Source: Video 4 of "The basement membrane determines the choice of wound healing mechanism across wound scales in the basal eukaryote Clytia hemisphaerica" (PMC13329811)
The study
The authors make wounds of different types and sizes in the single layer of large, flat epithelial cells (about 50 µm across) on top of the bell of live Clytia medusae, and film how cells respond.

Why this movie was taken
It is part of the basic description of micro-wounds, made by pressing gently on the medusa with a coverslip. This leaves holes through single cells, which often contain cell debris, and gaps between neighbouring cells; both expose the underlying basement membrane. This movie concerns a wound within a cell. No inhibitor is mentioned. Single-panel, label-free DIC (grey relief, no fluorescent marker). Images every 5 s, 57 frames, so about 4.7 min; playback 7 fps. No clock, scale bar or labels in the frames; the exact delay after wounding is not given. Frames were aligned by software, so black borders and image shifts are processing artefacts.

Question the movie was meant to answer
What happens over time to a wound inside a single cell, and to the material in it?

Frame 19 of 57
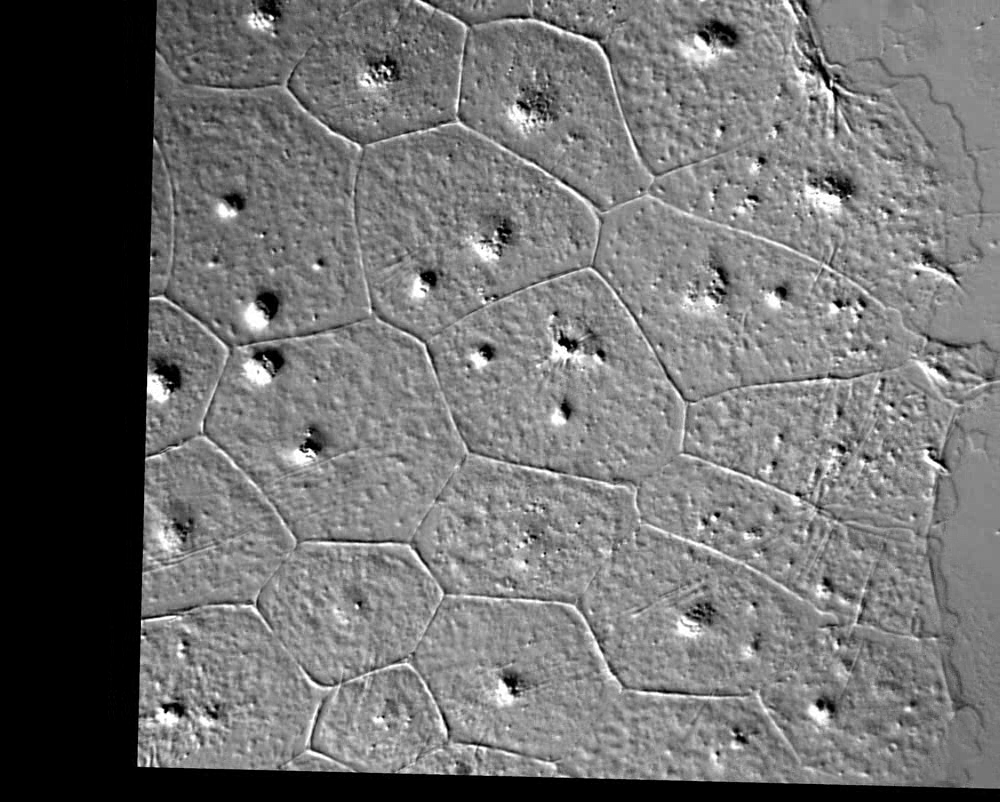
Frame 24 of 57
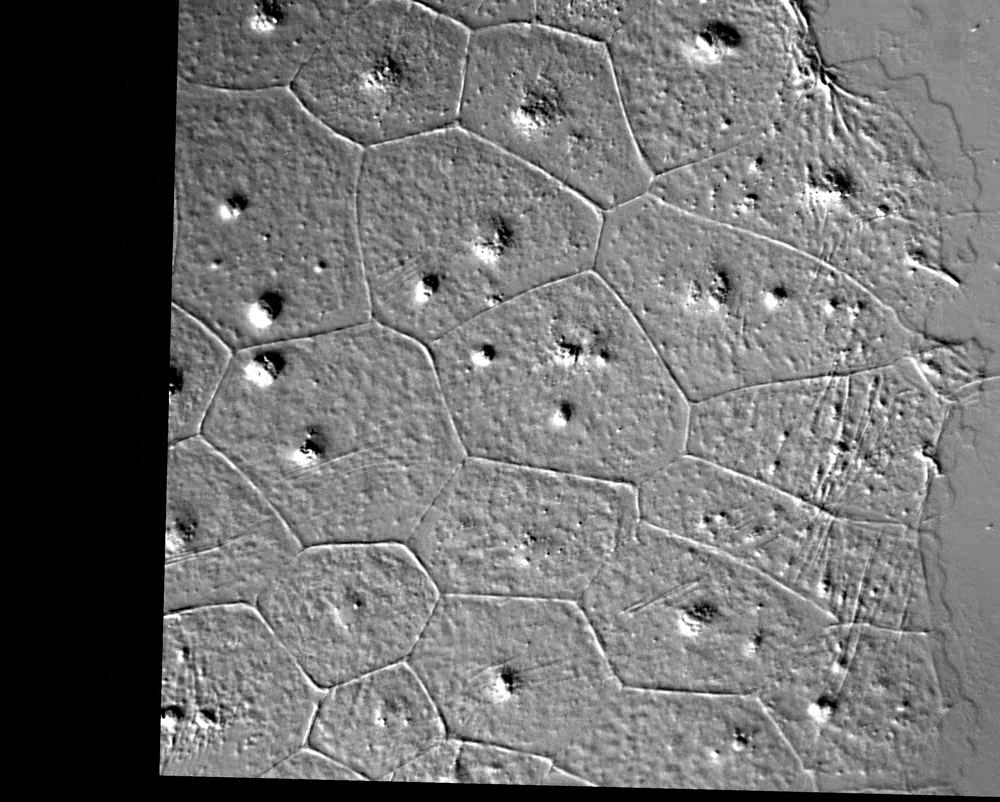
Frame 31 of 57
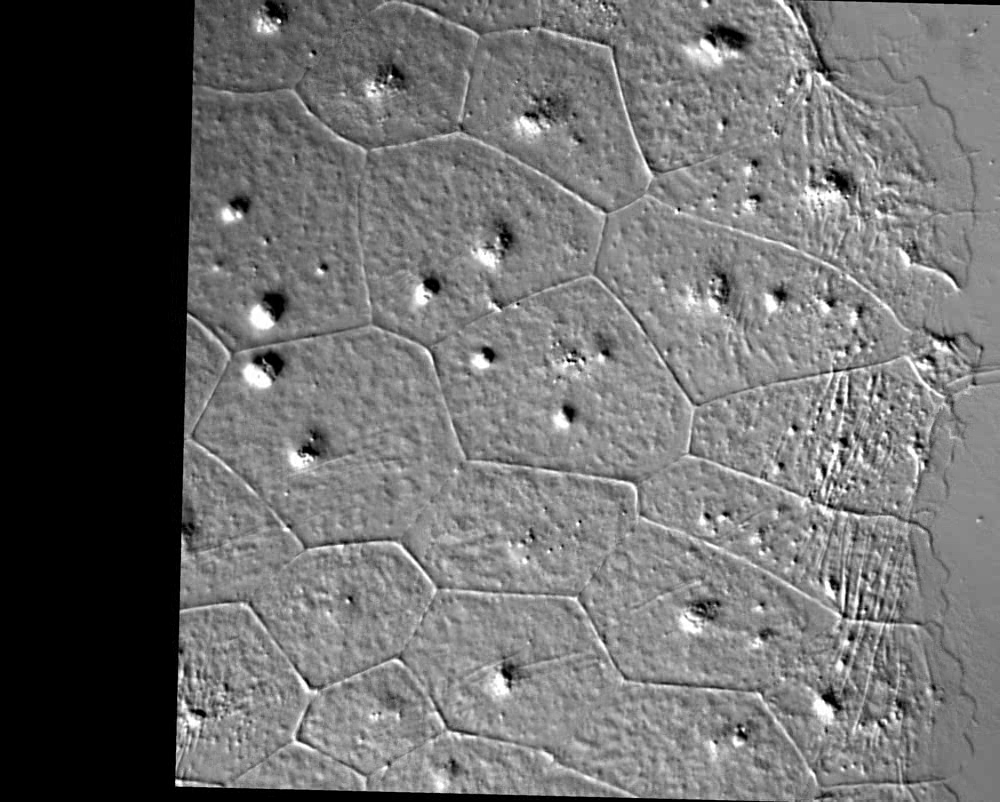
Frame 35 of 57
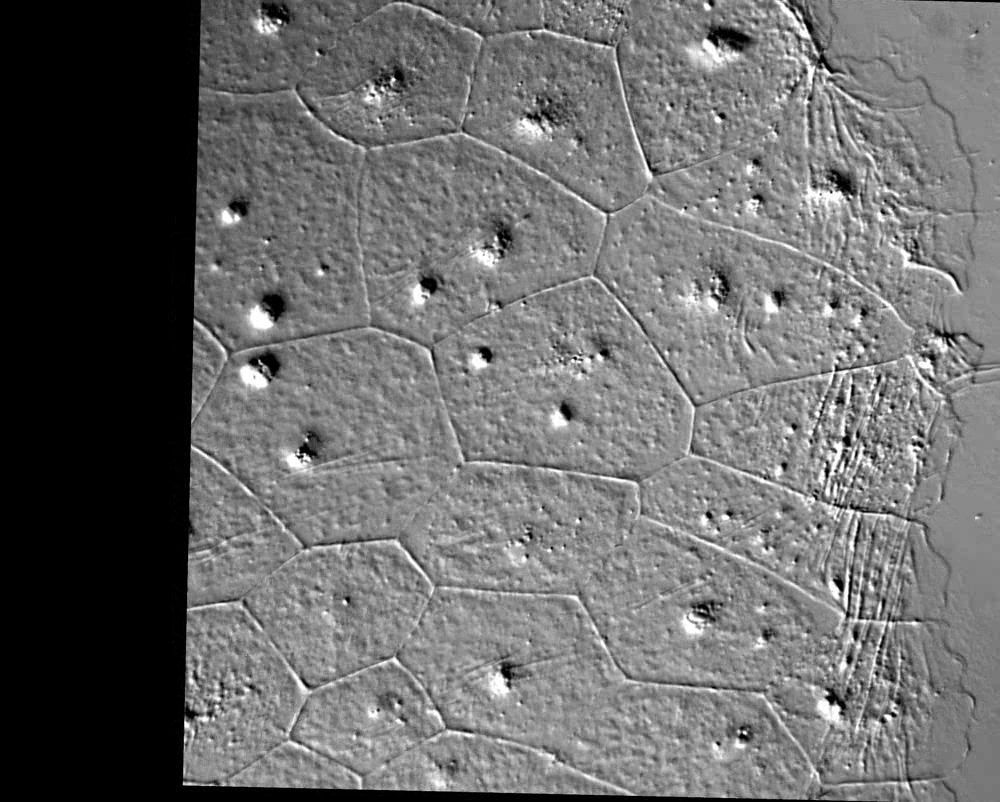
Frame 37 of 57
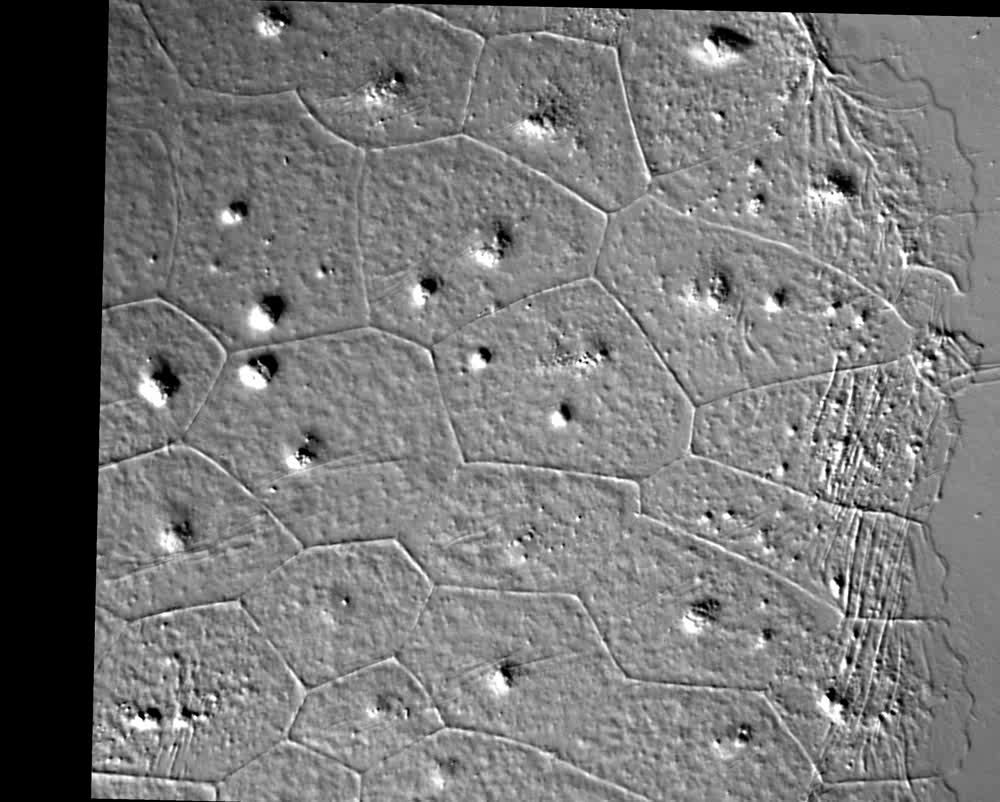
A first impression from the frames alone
Cell corners slide several micrometres while the inclusions keep their spacing. Seen: around frames 10-14 the upper corner lies clearly to the bare-area side of the cell's inclusion. By about frames 29-39 it lies almost directly above it, and the border rising from it has tilted. The lower corner shifts the same way, away from the bare area, by a similar amount. The spacing between this inclusion and the next cell's barely changes, so image rotation is a poor explanation. My rough estimate is 5-7 µm if the cell is about 50 µm wide. This contradicts the notes' repeated statement that borders barely move. Inference: contacts remodel, or lamellae slide over one another, while the thick cell centres stay anchored. Tissue shear may contribute, since other points nearby also shift a little.

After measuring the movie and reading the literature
Cell corners shift as healing skin shears unevenly
In a recovering jellyfish skin, one corner of one cell drifts about an eighth of a cell width past the cell's central lump within about two minutes; the surrounding cell surface goes part of the way with it, so uneven local stretching explains part of the drift and a shift of the cell edge itself may explain the rest.

What is missing comes first: there is no membrane label, a planned texture-based null test did not run, and the alignment crops this cell for much of frames 23-36. Cause and mechanism are therefore untested.

The first reader noticed corners of one interior cell moving sideways past its inclusion while inclusions keep their spacing. The cell lies at the left, above a debris-filled neighbour. The core of the observation holds. The upper corner starts 33 px to the bare-area side of its inclusion at frame 14 and is 7 px to that side at frame 39, and the border above tilts. Distances to the two neighbouring inclusions change by 1-6 px. Two details fail: the lower corner moves only half as far, and the frame-29 reading is weak. A third corner of the same cell first moves the opposite way, which rules out rotation.

The proposed refutation was a single affine strain. It fails: the upper corner lies 24 px off an affine fit to 18 inclusions. But inclusions miss it by up to 14 px, and corners as a class are hardly worse (median 8.5 against 6.5 px). The tissue deforms unevenly.

Fine surface texture is a better local marker. Around the lower corner, texture and corner travel together. Around the upper corner, patches in the next cell cover a third to a half of the corner's drift by frame 44. Between frames 14 and 29, 4 of 12 corners depart from local flow by more than 5 px: the upper corner by 7.8 and the right-hand corner by 11.9 px, with fit scatter of about 3 px. After frame 37, 10 of 10 corners follow the texture within 2.6 px.

Several measurements count against sliding. Eight of 12 corners show little excess, 1 of 4 inclusions also exceeds 5 px early, and this cell's own inclusion departs from local texture more than any corner does late. Centres are not generally anchored: a nearby inclusion moved 17 px. In untreated Movie S2, at a later stage, only 1 of 6 corners reaches 5 px.

The most economical reading is a sheet recovering from compression by uneven stretching, with a few margins shifting further early on. Junction remodelling, overlapping lamellae and different optical depths cannot be separated here. Ridges crossing this cell suggest compression, but that is inference.

In the parts of the paper read and in Figs 1 and 3, corner motion is not reported. Independent vertex sliding is known in fly embryos. The finding corrects the idea that borders barely move but is largely ordinary tissue deformation.

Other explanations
1. Junction or lamella sliding as the main cause (about 30%). FOR: the upper corner outruns 6 of 6 texture patches in three adjoining cells by 6-12 px and the right corner outruns 7 of 7 by 10-19 px by frame 29 (raw differences at 25-90 px distance, which include strain). AGAINST: 8 of 12 corners stay within 5 px of local flow; the lower corner shows none; 0 of 10 slide after frame 37; 1 of 4 inclusions tested the same way also exceeds 5 px (5.5 px), so the excess is not unique to corners. "Centres stay anchored" fails in general: the inclusion of a nearby cell moved -17 px by frame 39.
2. Single affine strain or shear (under 5%). AGAINST: 24 px residual.
3. Rotation or alignment artefact (under 5%). The movie was SIFT-aligned, but corners of one cell diverge.
4. Lines are folds, or lie at a different optical depth from the texture (about 10%, can coexist). FOR: the border between the right and lower corners fades and real ridges appear nearby. AGAINST: the lines form a stable three-way network. Depth is untested.
5. The inclusion is the outlier (can coexist). In frames 37-46 this inclusion departs from local texture by 4.3 px, more than any of the 10 corners; it moved about -2 px by frame 39 while texture elsewhere in its cell moved about -5 px.

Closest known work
PMC6037471 (opened), nearest: three-cell vertices slide independently along cell peripheries in Drosophila germband extension. Same: corners of one cell move independently over minutes. Different: intercalation-driven, fluorescent, many vertices measured. Left as new: only that a similar-looking early excess is measured at a few corners in one label-free jellyfish movie.
PMC13329811 (source, opened): contraction then relaxation, no corner motion in the parts read.
PMC5735930 (Clytia wound healing 2017; opened, but my passage search returned no match, a check, so only the abstract opening was seen).
PMC10620158 (abstract opening only; the attempt to read it was refused) and PMC7524552 (abstract opening only).

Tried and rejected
First inclusion tracks were dropped by a dark-pixel validity test; fixed in a check. A local-flow script had a syntax error, rerun in a check. Rejected: single affine strain and rotation; inclusions anchored everywhere; corners as a class sliding more than inclusions (8.5 against 6.5 px).
Not run: the texture null distribution (a check stopped first), so significance rests on fit scatter.
Granule motion in treated movies: Latrunculin 0.6 px, blebbistatin 1.1-1.5 px non-affine, against 5.3 and 2.4 px here; conditions are unmatched, so this is a noise floor, not a drug test. Untreated S2 and S1 gave 3.3 and 3.5 px, so uneven motion is ordinary.
Correction to my first draft: the right corner's raw excess over surrounding patches is 10-19 px, not 7-10 px, and only a third to a half of the upper corner's drift is shared with the patches.

